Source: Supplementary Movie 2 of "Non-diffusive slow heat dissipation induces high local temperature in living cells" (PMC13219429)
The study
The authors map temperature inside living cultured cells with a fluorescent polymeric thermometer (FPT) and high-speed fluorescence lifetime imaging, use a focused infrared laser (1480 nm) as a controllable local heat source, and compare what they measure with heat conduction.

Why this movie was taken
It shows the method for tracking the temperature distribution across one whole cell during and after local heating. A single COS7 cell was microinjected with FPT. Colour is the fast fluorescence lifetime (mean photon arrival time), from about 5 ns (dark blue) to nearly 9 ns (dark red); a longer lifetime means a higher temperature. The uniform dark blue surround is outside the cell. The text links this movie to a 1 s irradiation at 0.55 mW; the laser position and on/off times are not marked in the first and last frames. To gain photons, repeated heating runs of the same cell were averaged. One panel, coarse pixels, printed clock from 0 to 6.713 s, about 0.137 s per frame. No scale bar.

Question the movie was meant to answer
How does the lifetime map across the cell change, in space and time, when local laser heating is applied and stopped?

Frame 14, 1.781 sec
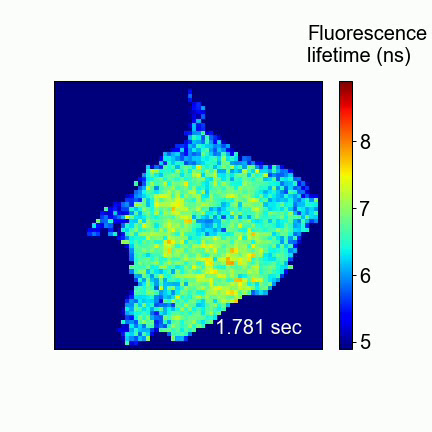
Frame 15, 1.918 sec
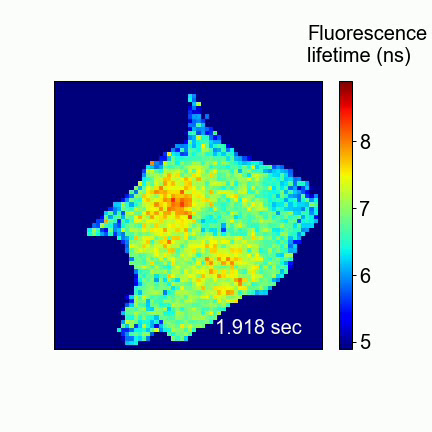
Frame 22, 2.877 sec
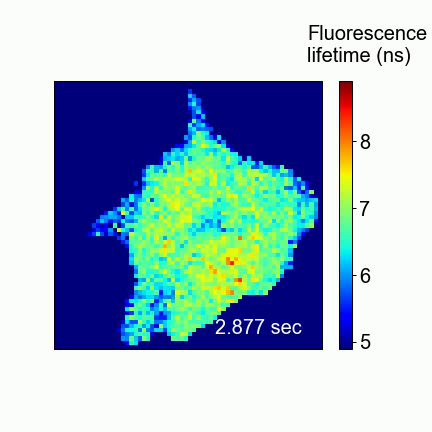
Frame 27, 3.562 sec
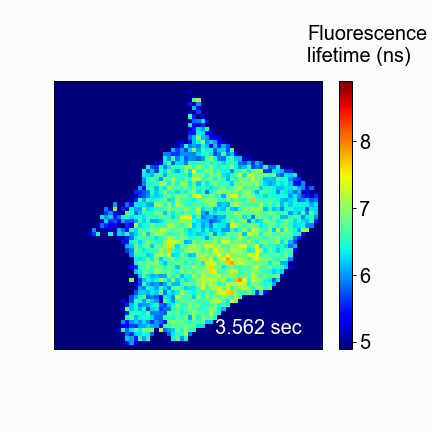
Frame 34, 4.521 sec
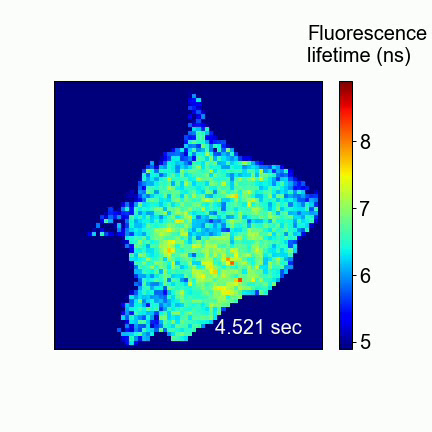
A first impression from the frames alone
Warming and cooling each have a fast step followed by a slower component lasting many frames. Seen: after the near-step at frames 14 to 15, FPT at the peak continues from about 8.2 to 8.7 ns by frame 20. After the abrupt drop at frames 22 to 23, the excess falls from 0.13 to 0.07 to 0.02 ns by about 4.5 s. A laser that came on partway through frame 14 can explain one weak frame, not several frames of further climb. Conduction crosses a cell in far less than one frame, so a slow part needs a heated volume larger than the cell, a barrier or store for heat, or slow FPT. This is the feature most likely to bear on whether heat in cells follows simple conduction.

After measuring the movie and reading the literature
Slow warming and cooling around a laser-heated spot
When a laser heats one spot in a cell, most of the temperature change takes about a frame but a smaller part takes up to seconds; the paper already reports this as non-diffusive heat dissipation, and a simple conduction model of the heated water and glass around the cell reproduces much, but not all, of it.

A COS7 cell filled with a polymer thermometer is warmed at one spot by an infrared laser for about 1 s. The first reader saw a fast and a slower part in both warming and cooling. The pixels agree. Whole-cell excess goes 0.12, 0.44, 0.56, 0.63, 0.67, 0.72, 0.74 ns over frames 14-20, falls to 0.27 and 0.13, and creeps to about 0.02 ns near 4.1 s; noise is 0.007 ns and the tail constant 0.76 s. The cooling tail is present in 4 of 4 cells, the slow warming in 3 of 3 heated long enough.

The observation is not new. The paper is about it: Fig. 4a plots this cell, Fig. 3c both phases, and Supplementary Note 3 gives 231 ms and 3.33 s. The authors conclude that cells dissipate heat non-diffusively. The cause cannot be settled from these movies, because none records open medium under the same beam.

Two measurements bear on it. The residual is not peaked at the hot spot in 4 of 4 cells and is level to about 20 px, but it declines outward beyond 20-30 px in some, and rises with local heating across pixel bins in 4 of 4. In the one 5 s movie, missing warmth early in heating nearly equals leftover warmth after it, as any linear store would give.

I simulated plain conduction with heat absorbed along the laser cone in deep medium above glass, with no cell. Residuals at 0.34 s were 11.5, 15.6 and 24.2% after 0.5, 1 and 5 s, equal in every ring. So duration dependence and weak size dependence, the paper's two arguments, need not exclude conduction; its own model starts from a 0.65 um hot sphere. But the fits miss by two to three times the noise in all four movies, over-predict late tails, overshoot the 0.5 s tail, rise too early in the main movie, and need free amplitudes.

The liposome cooled quickly. It sat in a sealed 50 um deep well, whereas cells sat under 2 mL of medium. A 50 um layer cuts the model residual within 10 um from 17.2 to 5.6%, compatible with the one liposome movie at 0.3-0.5 s, but late values run about 2 SE lower. The vesicle, nuclear and inhibitor differences are not explained.

Beam, absorption and layer values are assumed. Conduction outside the cell is a plausible alternative, about even odds, not a refutation.

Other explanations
1. Cell-intrinsic non-diffusive dissipation (the authors' view), about 30% as main cause; a partial share is not excluded. For: liposomes and GPMVs cool faster, nucleus slower than cytoplasm, a transcription inhibitor speeds nuclear cooling; residual rises with local heating in 4 of 4 movies. Against: duration dependence and level residual also arise in the conduction model; the authors' own model starts from a hot sphere of radius 0.65 um. Untested here: inhibitor, nucleus, GPMV data.

2. Thermal barrier at membranes or interfaces, about 6%. Not visible outside the cell, so untested; authors estimate at most 5% slowing.

3. Slow FPT or chemical environment, about 5%. Against: control copolymer flat, response under 9 ms, Rhodamine B and Cy3 give the same tail. From the paper, not measured by me.

4. Objective, stage or focus drift during heating, about 5%. Would give a level offset; not testable.

5. Averaging jitter across repeated runs, about 4%. Explains partial frames 14 and 22, not a 0.76 s tail.

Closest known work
PMC13219429 (source; the only paper opened): same movie, same two-phase result, read as non-diffusive. Left as new: only a conduction alternative, partly supported, plus the ring and mirror measurements.
PMC11609584 (Heat application in live cell imaging, review): abstract opening seen only.
PMC4204065 (ER thermo yellow): abstract opening seen only; gradients from external heat sources.
Song et al., Chem 2021, named by reviewer 2 as slower decay than conduction predicts; not opened.
Three searches returned no paper re-explaining the tail; too shallow to claim absence.

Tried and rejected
Colour saturation: negligible with the full bar. Partial exposure: explains frames 14 and 22 only; fitted heating 0.99 s. Residual peaked at the hot spot: not seen, 4 of 4, but pixel bins do show it rising with heating, 4 of 4, so strict uniformity is rejected too. A 50 um water layer for the cells: worse in 3 of 4 movies (RMS 0.026-0.035), better in the 0.5 s movie (0.016 against 0.023). Baseline shift: late minus pre-heating 0.001-0.005 ns; runs repeat about every 4 s after heating, so a tail from the previous run could hide in the baseline (inference).

